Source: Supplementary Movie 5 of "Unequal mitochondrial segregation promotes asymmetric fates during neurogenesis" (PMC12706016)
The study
The authors film progenitors dividing in the chick embryonic spinal neuroepithelium, measure the mitochondrial volume each daughter receives, and follow the daughters to learn their fate.

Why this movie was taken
It is one of several example sister pairs, named A and B. Neural tubes were electroporated at embryonic day 2 and imaged alive, en face (looking onto the apical surface), about a day later. Cre inserted at the Tis21 locus switches on mito-GFP in Tis21-positive progenitors. Left: 3D reconstruction of the mitochondria of sister A (cyan) and B (magenta) just after division; scale bar 5 µm. The printed Rmito is the smaller mitochondrial volume divided by the larger. Right: time-lapse of the apical marker ZO1-miRFP670 (white), which outlines the apical surfaces of cells; coloured dots mark A and B. The printed clock runs from 0 min to 31 h; per the methods, frames are 3 min apart at first, then 15 min. A daughter that divides again is scored as a progenitor; one whose apical surface progressively shrinks and detaches is scored as a neuron.

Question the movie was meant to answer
How are mitochondria shared between these two sisters, and what does each sister's apical surface do over time?

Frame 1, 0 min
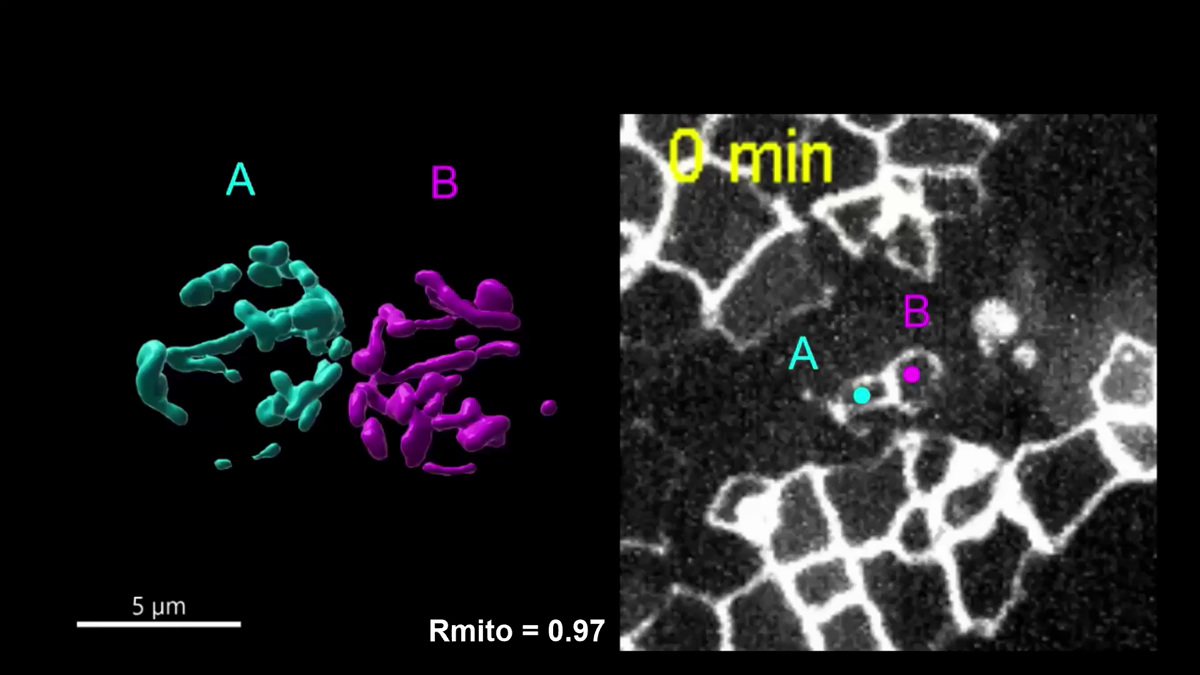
The chick spinal neuroepithelium is a pseudostratified sheet in which each progenitor spans the tissue and keeps a small apical face on the central canal side. A belt of junctions containing ZO1 rings that face and ties it to its neighbours, so the ZO1 reporter maps each cell's hold on the surface. Electroporation is mosaic, so the dark areas between outlined cells are probably unlabelled neighbours rather than gaps. Progenitors round up and divide at this surface. A daughter may stay attached and divide again, or withdraw its apical end and become a neuron. Tis21 generally marks progenitors that have entered neurogenic divisions, but it does not fix what each daughter becomes.

Here a Tis21-positive mother has just divided. The sisters have small, adjoining apical faces separated by a bright ZO1 border, most likely the new junction built between them as the mother's surface was cleaved. Their mitochondria, short tubules and fragments, already form two separate sets of nearly equal volume (Rmito 0.97), so neither sister starts with a clear advantage in mitochondrial volume. That ratio says nothing about mitochondrial activity. Fate is still unreadable: the test is whether these equally supplied sisters now treat their apical surfaces alike.

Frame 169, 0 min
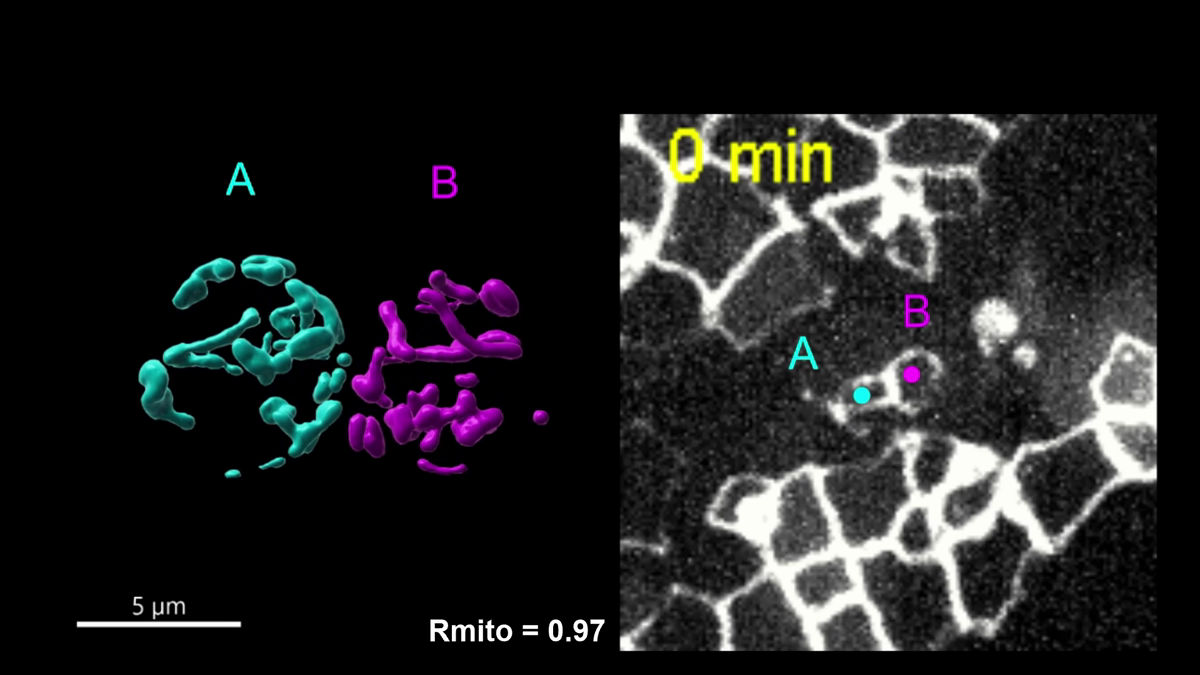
No biological time passes here: the clock stays at 0 min and the ZO1-marked apical faces are unchanged. The mitochondria only appear to rearrange because the reconstruction is being rotated, so this is not movement, fusion or fission.

The turning view does strengthen the reading of the partition. The two sets meet at the division plane but stay separate from every side, with no tubule visibly running across, as expected if cleavage has already divided the mother's mitochondria. In both sisters the mitochondria curve around a largely empty centre: A's opens in the starting view, B's when the pair is turned almost edge-on. The space is probably where the chromosomes or re-forming nucleus exclude them, though no DNA marker is shown to confirm this. Seen from all angles, neither set is clearly more tightly packed than the other. The sisters therefore start alike in arrangement as well as in volume, as far as this reconstruction shows, and any later difference between them would have to come from something else.

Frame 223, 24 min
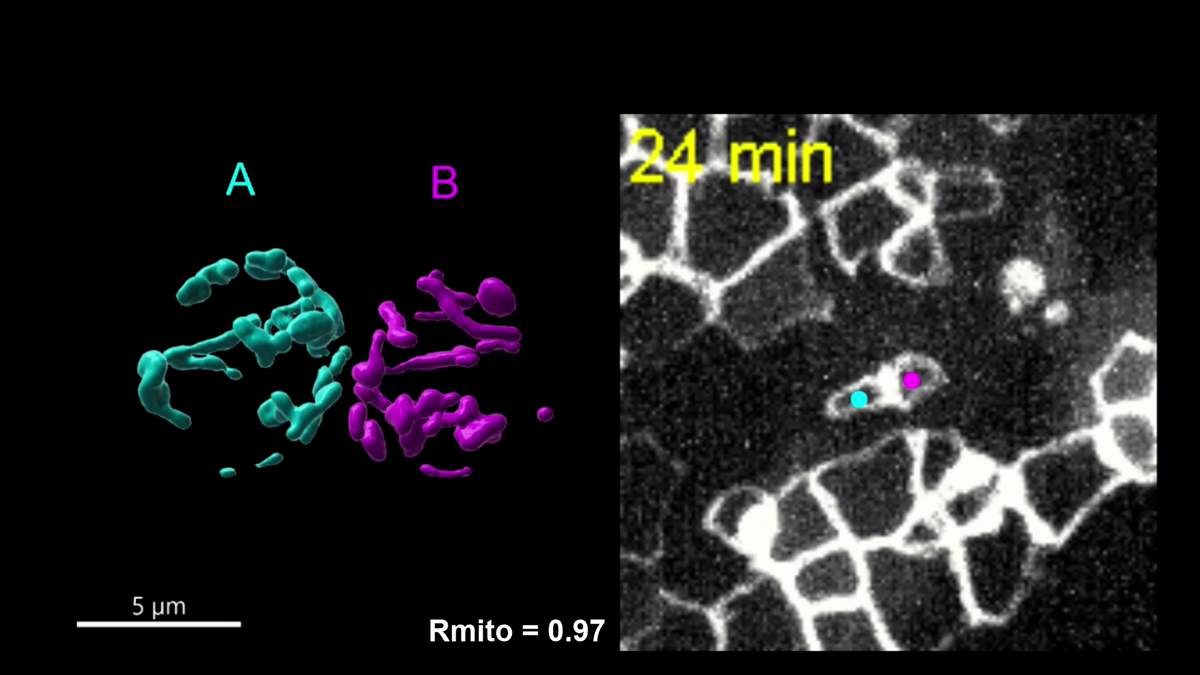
Both sisters are consolidating their attachment to the apical surface after cleavage. At 0 min their ZO1 outlines were ragged and incomplete, with loose ends beside A and a gap around B. Within about 10–15 min each forms a smoother, nearly closed ring, and ZO1 becomes denser at their shared border. The likely process is remodelling of the mother's divided junction belt while new junction is added between the daughters, with actomyosin tension probably straightening the edges; neither actin nor myosin is labelled here.

A's face has become narrow and B's rounder, but both remain small and anchored, so this is not yet a difference in fate. Small faces are expected so soon after a division.

The surface around them is also active: in the cluster below the pair, one small neighbour's face nearly closes, while faces in the cluster above open up. The mitochondrial reconstruction remains the just-after-division snapshot, so it says nothing about mitochondria at 24 min.

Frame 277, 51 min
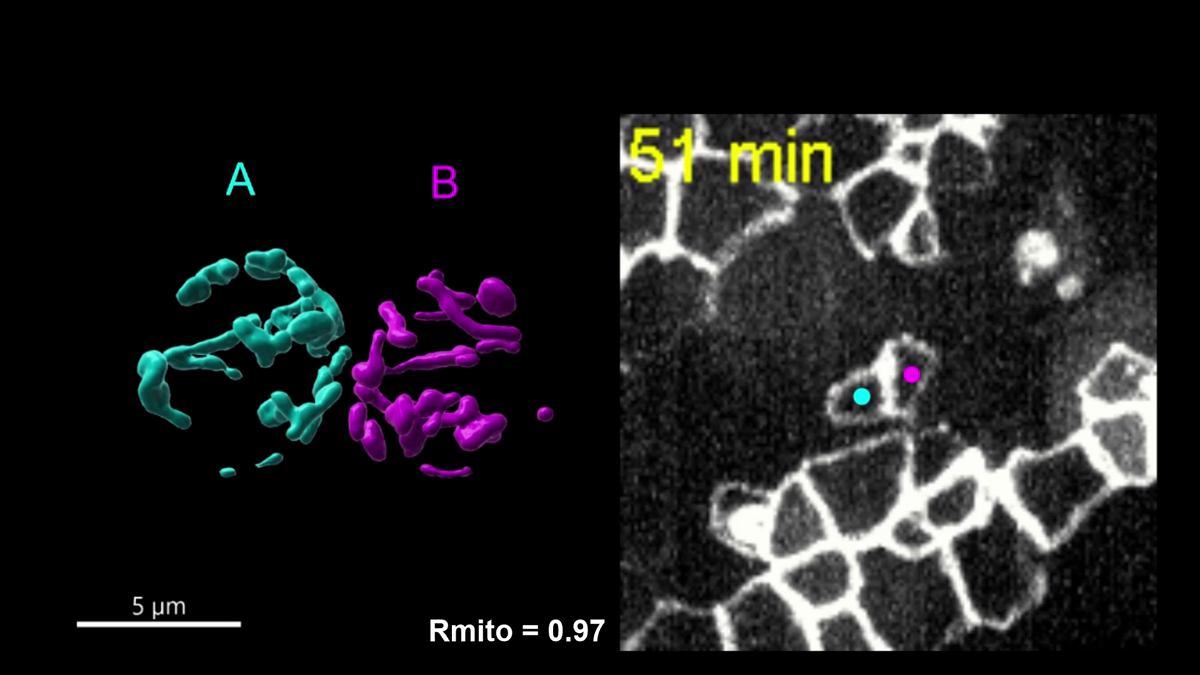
The sisters are turning their new contact into a proper cell–cell junction while their apical faces begin to open. At 24 min, ZO1 at their interface was a short, dense clump; by about 45 min it has drawn out into a longer, straighter border, as expected if junction material gathered at the cleavage site is being spread along a lengthening contact. A's slit-like face widens gradually, and B's extends along the shared border, so the pair now sits more side by side. Tension from neighbours and expansion of the apical membrane could both contribute; neither is measured.

Both faces grow by more than half and neither withdraws, so equal mitochondrial inheritance is so far matched by similar surface behaviour. In chick spinal neuroepithelium, apical faces are smallest at anaphase and dilate again over roughly the next half hour (PMC10570144), so this opening fits ordinary recovery from division. Fate remains open.

In the cluster below, small faces crowded among dense ZO1 are now clearly open, so the near-closure noted there earlier probably was not the start of detachment.

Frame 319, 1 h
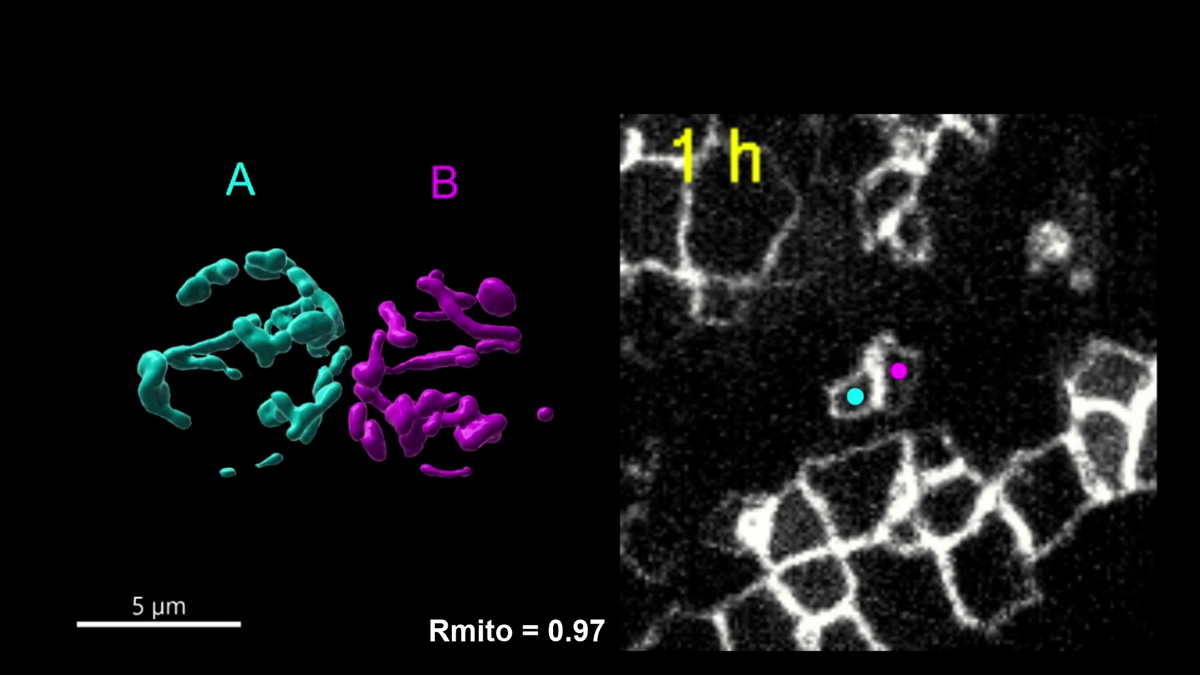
The sisters are holding their apical attachments rather than continuing to enlarge them. Through 69 min B keeps about the size it had at 51 min, while A gives back much of its gain, losing about a quarter of its area and becoming more compact and angular. Their shared border remains the strongest ZO1 line of the pair. The opening seen by 51 min has therefore stopped in B and partly reversed in A, perhaps because the young junction is still maturing and neighbours limit expansion. Over so short a time A's narrowing is not evidence of withdrawal.

When the clock changes to whole hours, "1 h" follows 69 min and ZO1 dims across the field, probably from a change in acquisition; B's fainter outer edge is thus not evidence of detachment.

A large neighbour up and to the left of the pair remodels more: its broad, hazy border becomes patchy by 69 min, then forms a thin, outward-curving edge. It is probably settling against a neighbour with little or no label, whose faint rounded haze fades over the same period; whether that neighbour was dividing cannot be told. Equal mitochondrial shares still accompany broadly similar surface behaviour.

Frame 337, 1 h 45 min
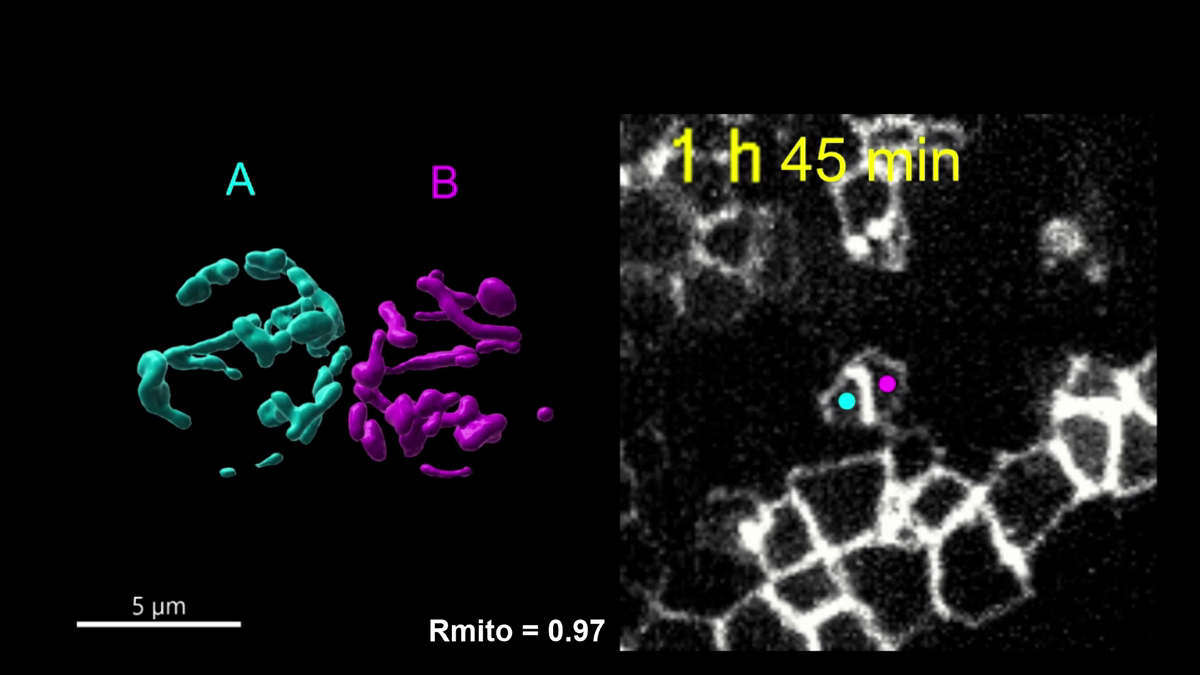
Both sisters stay anchored while the junction between them matures. Their shared ZO1 border, irregular at 1 h, becomes a smooth, continuous, slightly bowed line by 1 h 45 min, consistent with junction material spreading evenly along the contact. B's outer edge, faint at 1 h, is again traceable around most of its face, which supports the view that its dimming was not detachment. A's face narrows to a small triangle and B's now looks slightly larger, but the difference is too small and recent to signal fate.

The large neighbour up and to the left does not settle, as I suggested earlier. Its wide face blurs and breaks up by 1 h 30 min, and a small ZO1 ring lies there by 1 h 45 min. It may have divided: in chick spinal neuroepithelium, faces tend to widen up to about half an hour before anaphase and then constrict sharply, leaving small daughters (PMC10570144). Haze there makes a focus shift possible too.

A weakly labelled face between the lower cluster and B becomes easier to see, probably a neighbour remodelling its junctions.

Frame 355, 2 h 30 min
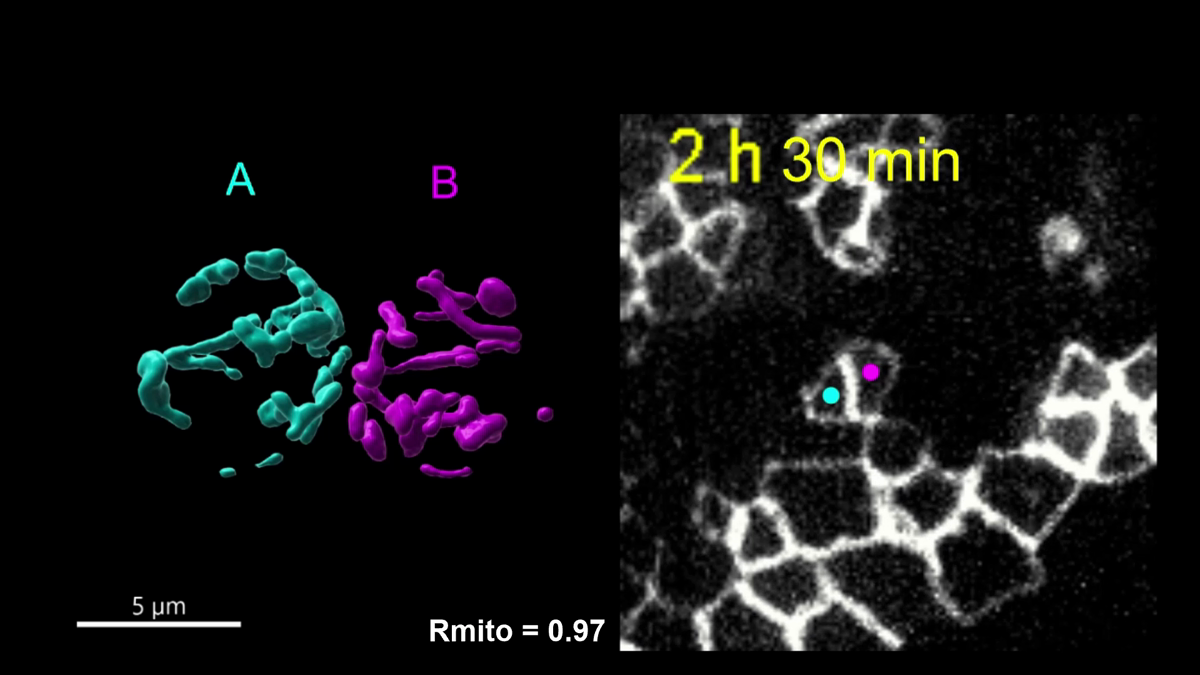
Both sisters keep their apical hold as their shared junction straightens. The bowed ZO1 border of 1 h 45 min is a nearly straight bar by 2 h 15 min, as expected if tension along the contact is now more even, though tension is not measured. B's outer ZO1 belt is clearer and its face is about one and a half times the area of A's small triangle, but neither face shrinks progressively. Nearly equal mitochondrial shares therefore still go with two anchored daughters.

The weakly labelled neighbour below B opens into a larger, rounder face, its junctions now meeting the pair near the foot of the sisters' border. In the group above, dense ZO1 spreads into a border between a large face and a small one, which then flattens to a slit; whether it will detach is unclear.

To the upper left, several hazy faces sharpen together into a polygonal network, which favours a focus change there and weakens my suggestion of a division.

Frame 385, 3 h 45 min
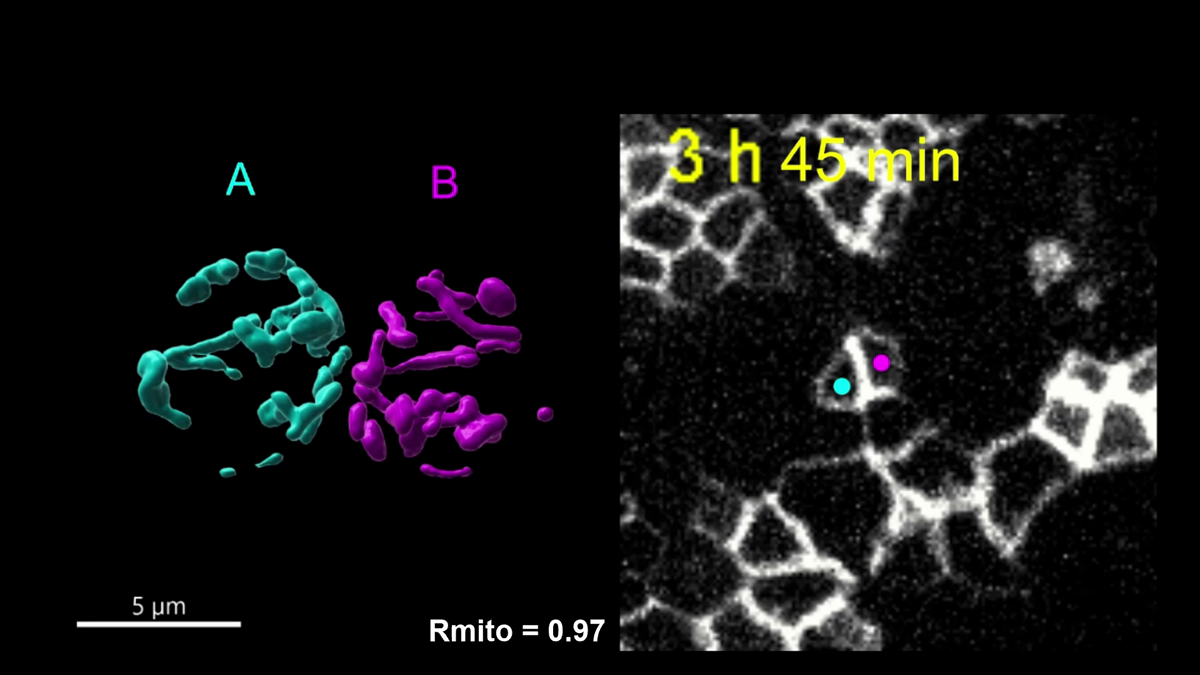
Both sisters keep their hold on the apical surface, and the junction between them is now their most stable shared structure. Their ZO1 border stays dense while it tilts, bows around 3 h 15 min and straightens again, so it is probably being pulled by changing neighbour forces rather than still assembling. A opens until its face matches B's around 3 h to 3 h 15 min, closing the gap of 2 h 30 min, then narrows and becomes more upright; B stays a small polygon. These swings leave no lasting trend, so nearly four hours of equal inheritance have brought neither clear expansion nor withdrawal.

In the lower cluster, a tiny face wedged at a junction is a clear ring at 2 h 45 min, narrows through 3 h 15 min and is lost within dense ZO1 by 3 h 45 min. That order fits apical constriction, possibly a neighbour leaving the surface, but borders there blur at 3 h 30 min, so detachment is unproven. Of two larger faces beside it, one rounds up at 3 h 30 min and both then lose parts of their outlines, which could reflect mitotic rounding or a shift in focal plane.

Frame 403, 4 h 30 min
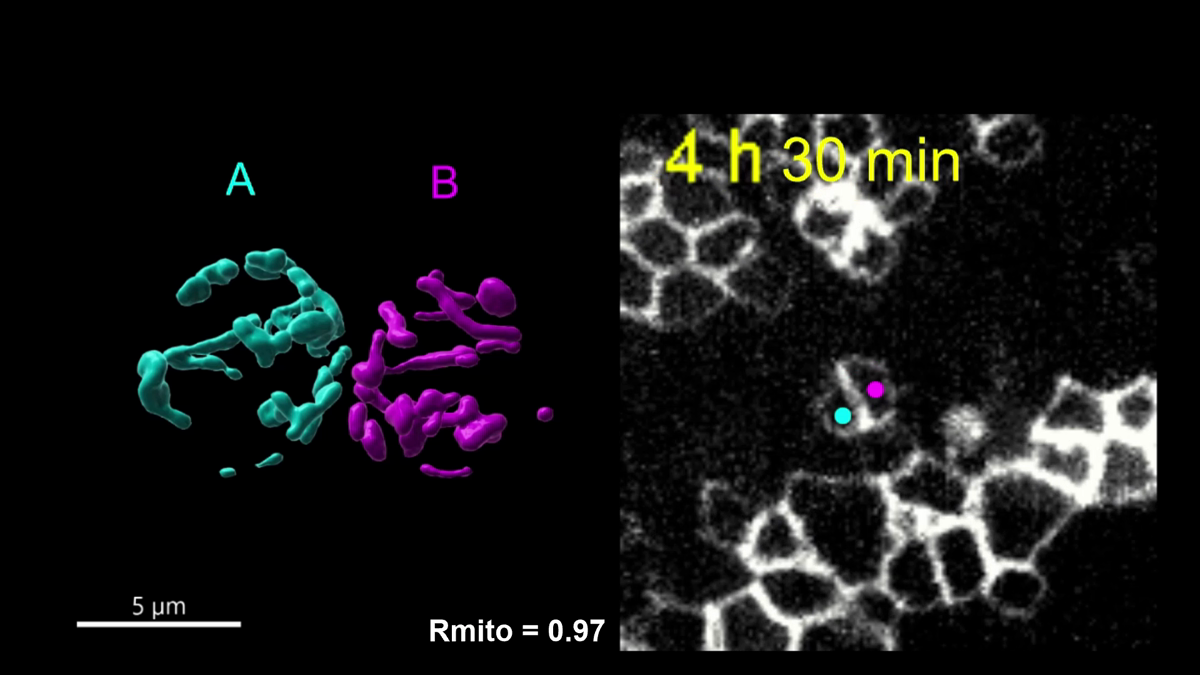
Both sisters remain anchored, but the ZO1 belt between them becomes less prominent. Their shared border stays thick and straight at 4 h, then thins and tilts by 4 h 30 min, while A's outer edge grows faint. Clusters nearby stay bright, so a field-wide dimming is unlikely, but a local focus change could explain it as well as junction remodelling. B's face now looks clearly more open than A's. With no sustained shrinkage of either, equal mitochondrial inheritance still predicts nothing visible about fate.

The weakly labelled neighbour beneath them narrows, reopens, then loses its visible borders by 4 h 30 min, too abruptly to call detachment.

In the lower cluster, a tiny ring is visible again at 4 h, so my earlier suggestion of a cell leaving there is weakened. Beside it, the two large faces that had lost their outlines return at 4 h as narrow, sharply bounded faces about half as wide. Where the rounded one stood there is now a narrow face and a small ring with a strong ZO1 border between them, so it has probably divided, with refocusing the alternative. In the upper cluster, the large triangular face gives way to smaller faces around dense ZO1, possibly through constriction or division.

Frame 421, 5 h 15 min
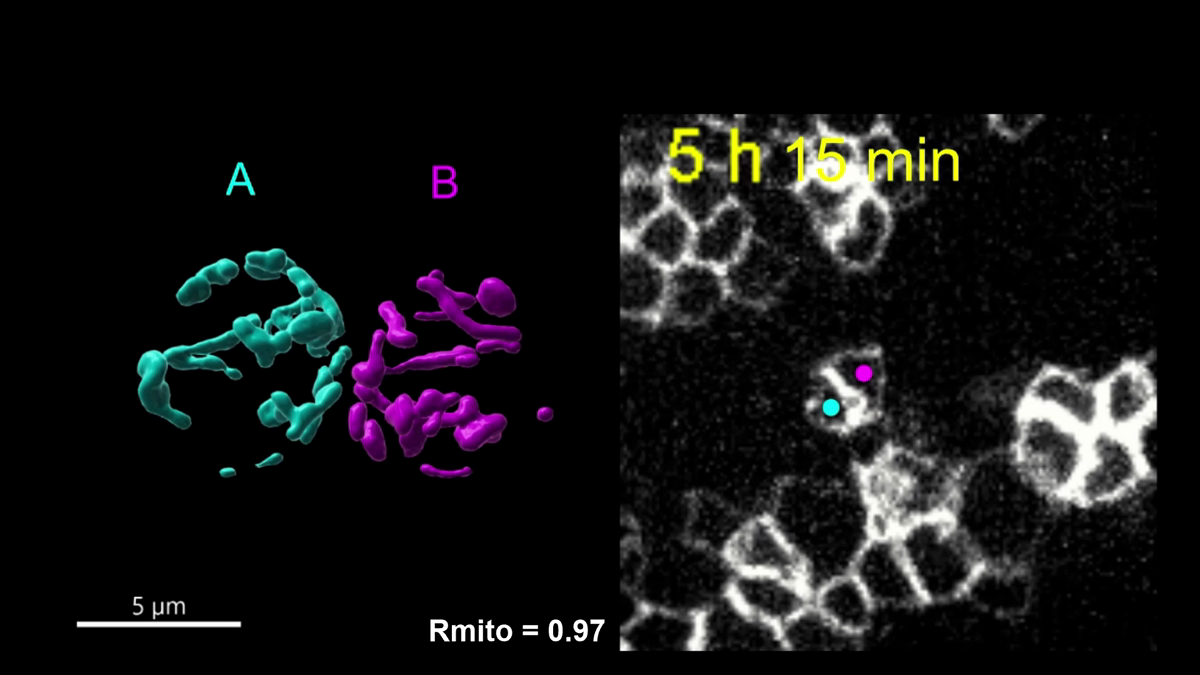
Both sisters are still anchored and are reshaping their apical faces together. Their shared ZO1 border is strong again from 4 h 45 min, and A's outer edge is traceable by 5 h, so the weakening at 4 h 30 min was transient, not a lasting loss of junction. B opens into a four-sided face, then narrows somewhat by 5 h 15 min. A looks smaller and more irregular, with ZO1 patches along its edge, but one frame cannot establish progressive shrinkage. Equal mitochondrial shares still come with no readable fate.

A diffuse ZO1-positive body next to the pair moves onto a face of the lower cluster. It may be shed apical material lying above the surface, or part of a cell out of focus. Below it, one of two adjoining faces widens as their shared border shifts, and the tiny wedged face is again a ring, further evidence against its departure. Two large neighbours lose much of their outlines together at 5 h 15 min, favouring a focal shift over simultaneous mitotic rounding.

